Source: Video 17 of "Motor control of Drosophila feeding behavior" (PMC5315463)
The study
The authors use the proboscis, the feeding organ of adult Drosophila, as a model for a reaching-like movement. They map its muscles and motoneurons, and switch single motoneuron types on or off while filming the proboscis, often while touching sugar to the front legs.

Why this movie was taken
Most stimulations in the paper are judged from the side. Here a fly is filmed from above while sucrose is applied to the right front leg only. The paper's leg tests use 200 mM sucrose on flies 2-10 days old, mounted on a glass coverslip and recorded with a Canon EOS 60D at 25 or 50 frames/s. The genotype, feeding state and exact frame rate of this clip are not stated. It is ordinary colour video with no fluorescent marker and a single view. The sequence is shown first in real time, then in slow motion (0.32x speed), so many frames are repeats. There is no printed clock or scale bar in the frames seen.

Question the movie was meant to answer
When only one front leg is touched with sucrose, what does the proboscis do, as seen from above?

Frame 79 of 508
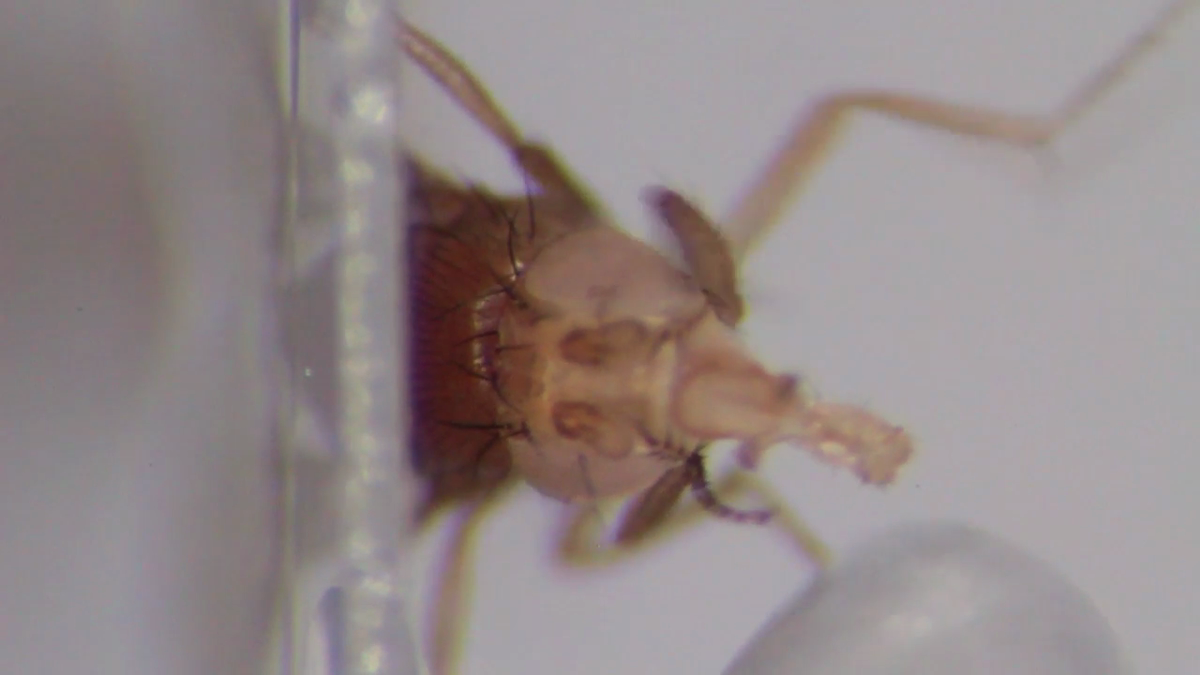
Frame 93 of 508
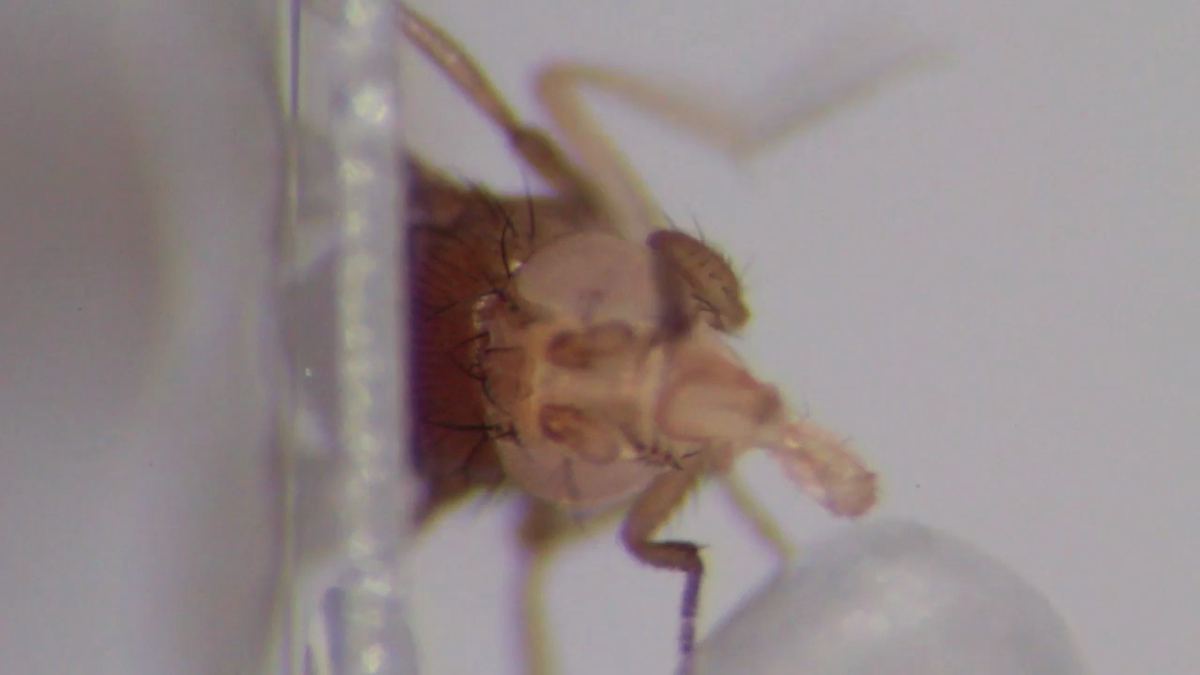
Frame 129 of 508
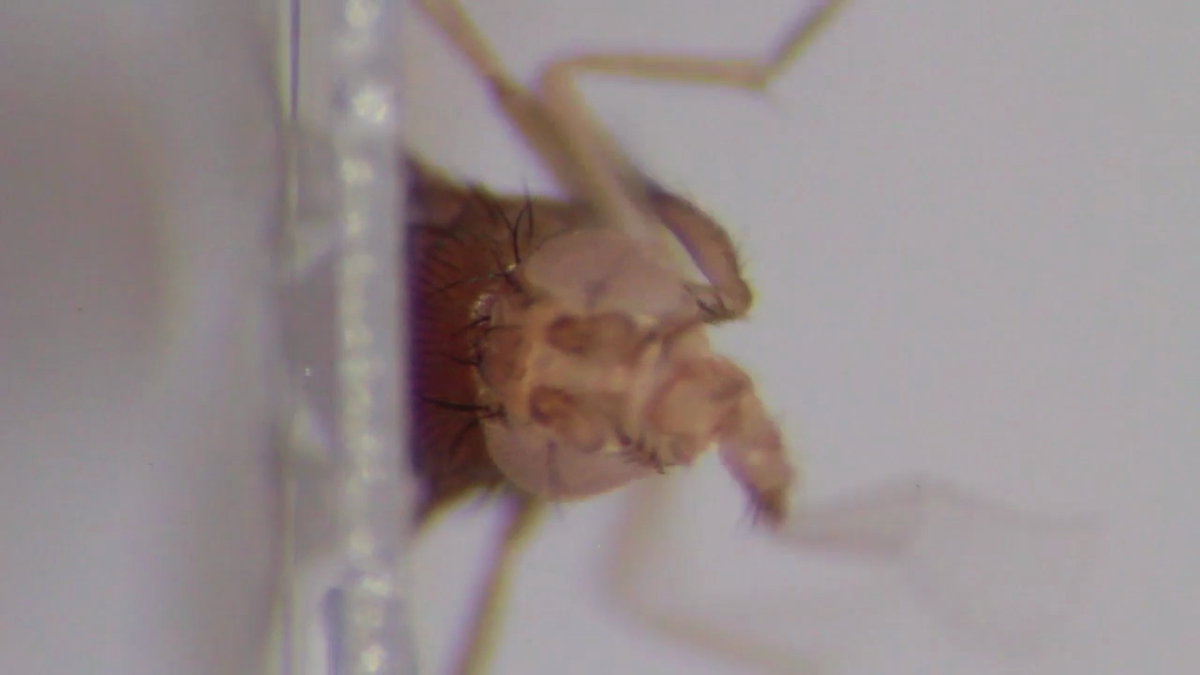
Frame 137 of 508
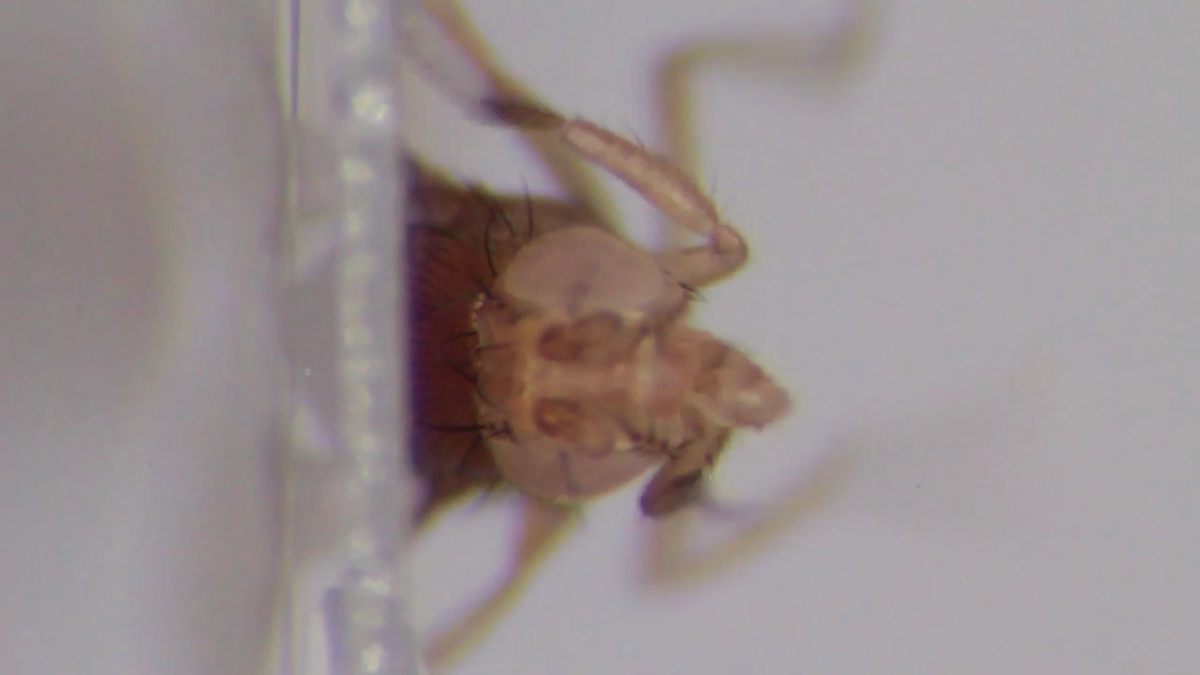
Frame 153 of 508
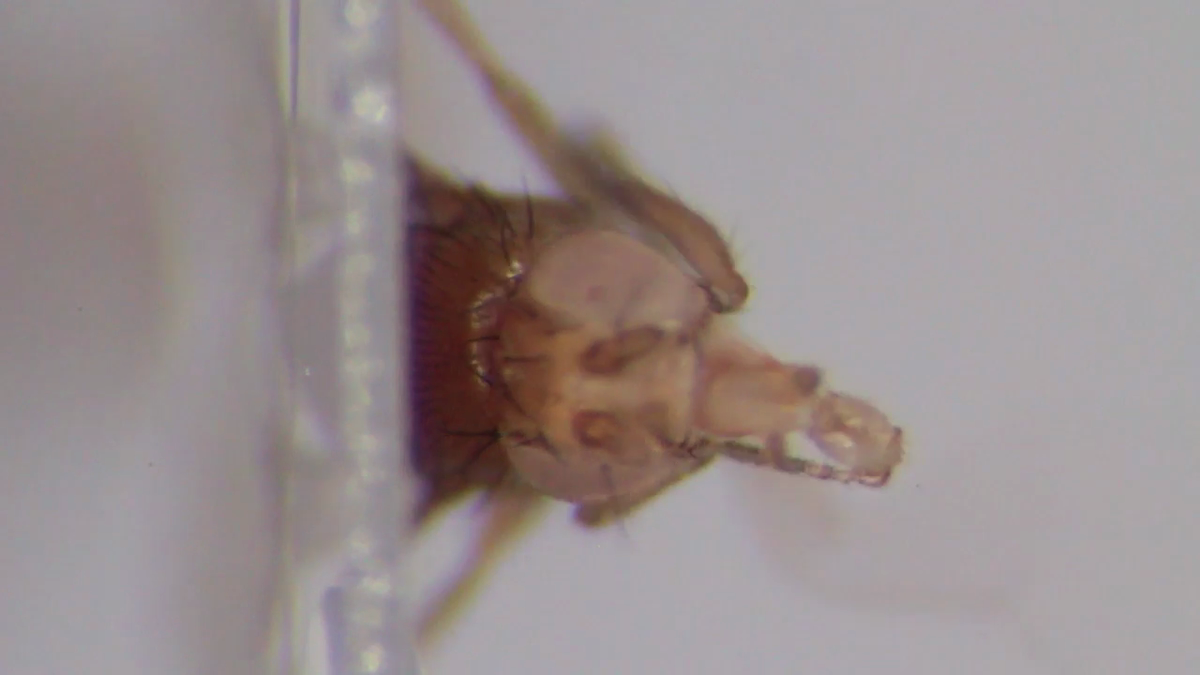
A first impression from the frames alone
Repeated cycles of labellar opening, closing and a sharp bend without evident drinking. Seen: the tip parts into two lobes (102, 420, 463), closes, the haustellum bends to nearly 50 degrees with the proboscis looking shorter (439, 478), and re-extends with open lobes; bends are about ten original frames apart, while both right legs seem to stay at the drop. Established: feeding flies make rhythmic proboscis movements when sipping. Inference: a central feeding or search rhythm runs without successful ingestion and lies on top of the lateral aim. Opening consistently precedes the bend, which suggests an ordered motor sequence. Drop motion or brief unseen contact could also pace it.

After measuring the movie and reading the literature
Fly mouthpart repeatedly opens, closes and flexes
In one fly with sugar on one front leg, the extended mouthpart opened its two lips four times and flexed and re-extended cleanly twice; a light-stimulated fly in the same paper flexed and re-extended once with no drop present, so this is probably ordinary feeding movement, though what paces it was not tested.

What could not be tested comes first: whether leg taste alone paces the movement, whether the lips touched the drop, and whether the fly swallowed. There is one fly, one view and no marker. Figures other than Fig 1 and the supplementary file were not opened.

Sugar on a fly's front leg makes it unfold the proboscis and spread the two lips at its tip. The first reader saw repeated opening, closing and bending beside the drop and proposed a central rhythm without drinking.

The movements are real. The second half of the file repeats the first, so it is one response. The lips open four times, around 83, 100, 110 and 121, and each opening is followed by a bend, around 90, 104, 114 and 125. In three of four the lips shut one or two frames before the bend. Only two of four bends, 104 and 114, are clean flex-and-re-extend events. The first coincides with the foreleg shifting and looks like re-aiming; the last becomes full retraction. Intervals are 10 to 13 frames apart from one opening interval of 17, and the autocorrelation is only about 0.3. 'Repeated' is supported; 'rhythm' is not established.

Does it need the drop? In the paper's Video 2, sweet-sensing cells are switched on by light with no drop. One fly there extends, partly retracts, re-extends and retracts again, about 13 frames between retractions. One cycle can therefore occur without a drop. Against a sustained central rhythm, that fly is nearly or fully retracted before the light ends, and its activated cells include labellar ones. Of five other movies opened, only this one repeats clearly. The main fly also re-extends after the drop has gone, but onto a tarsus that may be wet.

'Without ingestion' cannot be kept: in projection the tip meets the drop edge at 96-97 and 121-123. The drop moved back before one bend and during another, and its tracking was too flawed to exclude pacing by the drop.

The source paper uses Video 17 for sideways aim and times lip spreading once per stimulation. I found no repeated cycle in the parts read. Leg-guided reaching and labellar movement during extension are already published. What is left is the order and spacing within this one response.

My reading, about 65%, is ordinary feeding or probing movement riding on a sideways aim. Timing is inferred: 0.2 s per later interval if the clip is 50 frames/s, 0.4 s if 25. Leg-restricted light, a side view and dyed sugar would decide.

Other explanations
1. Labellar contact with the drop, then withdrawal (20%). For: tip at the drop edge in projection at 96-97 and 121-123. Against: openings at 108-111 and the 114 bend show a small gap by eye; Video 2 has one cycle without a drop. One view and different focus leave contact open.
2. Drop or leg movement (13%). For: the drop moves back at 97-102 before bend 104 and at 122-126; angle correlates up to 0.46 with template drop position and 0.38 with leg position, and up to 0.68 with edge position and -0.72 with edge velocity. These are contaminated (template clamped in 106-116, edge track hit the proboscis) so they neither support nor exclude it. Against: little drop movement around 114 by the less affected median edge (544-556 px in 111-116), and Video 2.
3. Re-aiming toward the touched leg: likely for 1 of 4 bends (89-91); not for 104 and 114, when the leg stays.
4. Replay duplication or segmentation artefact (under 2%): excluded by viewing real-time frames.

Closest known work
Nearest opened: PMC7316511 (McKellar 2020, passages). Same: directed proboscis reaching guided by leg contact with sugar, joint angles and extension bouts measured. Left over: the open-close-flex order and spacing in this one response.
PMC3384023 (passages): scores PER with or without labellar movements to repeated sucrose presentations; within-response spacing not timed in what I read.
PMC5315463 (source, opened in part): same spreading, retraction and lateral aim; no repeated cycle in what I read.
PMC9882754 (abstract only): proboscis probing; labellar touch cells feed extension and spreading circuits, supports rival 1.
PMC6668987 (abstract only): sip-triggered feeding control.
Rhythmic sips on flyPAD (Itskov 2014): memory only, not found by search, not checked.

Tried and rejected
Template drop tracking hit its search limit and edge tracking caught the proboscis; correlations are reported under rivals but given no weight. Autocorrelation is too weak with 4 events. Video 2 tip peaks after frame 76 are legs. Video 1 is too short to count as a negative. Videos 8 and 13 were sampled coarsely and give no period. Video 16 was too dark in its control part.

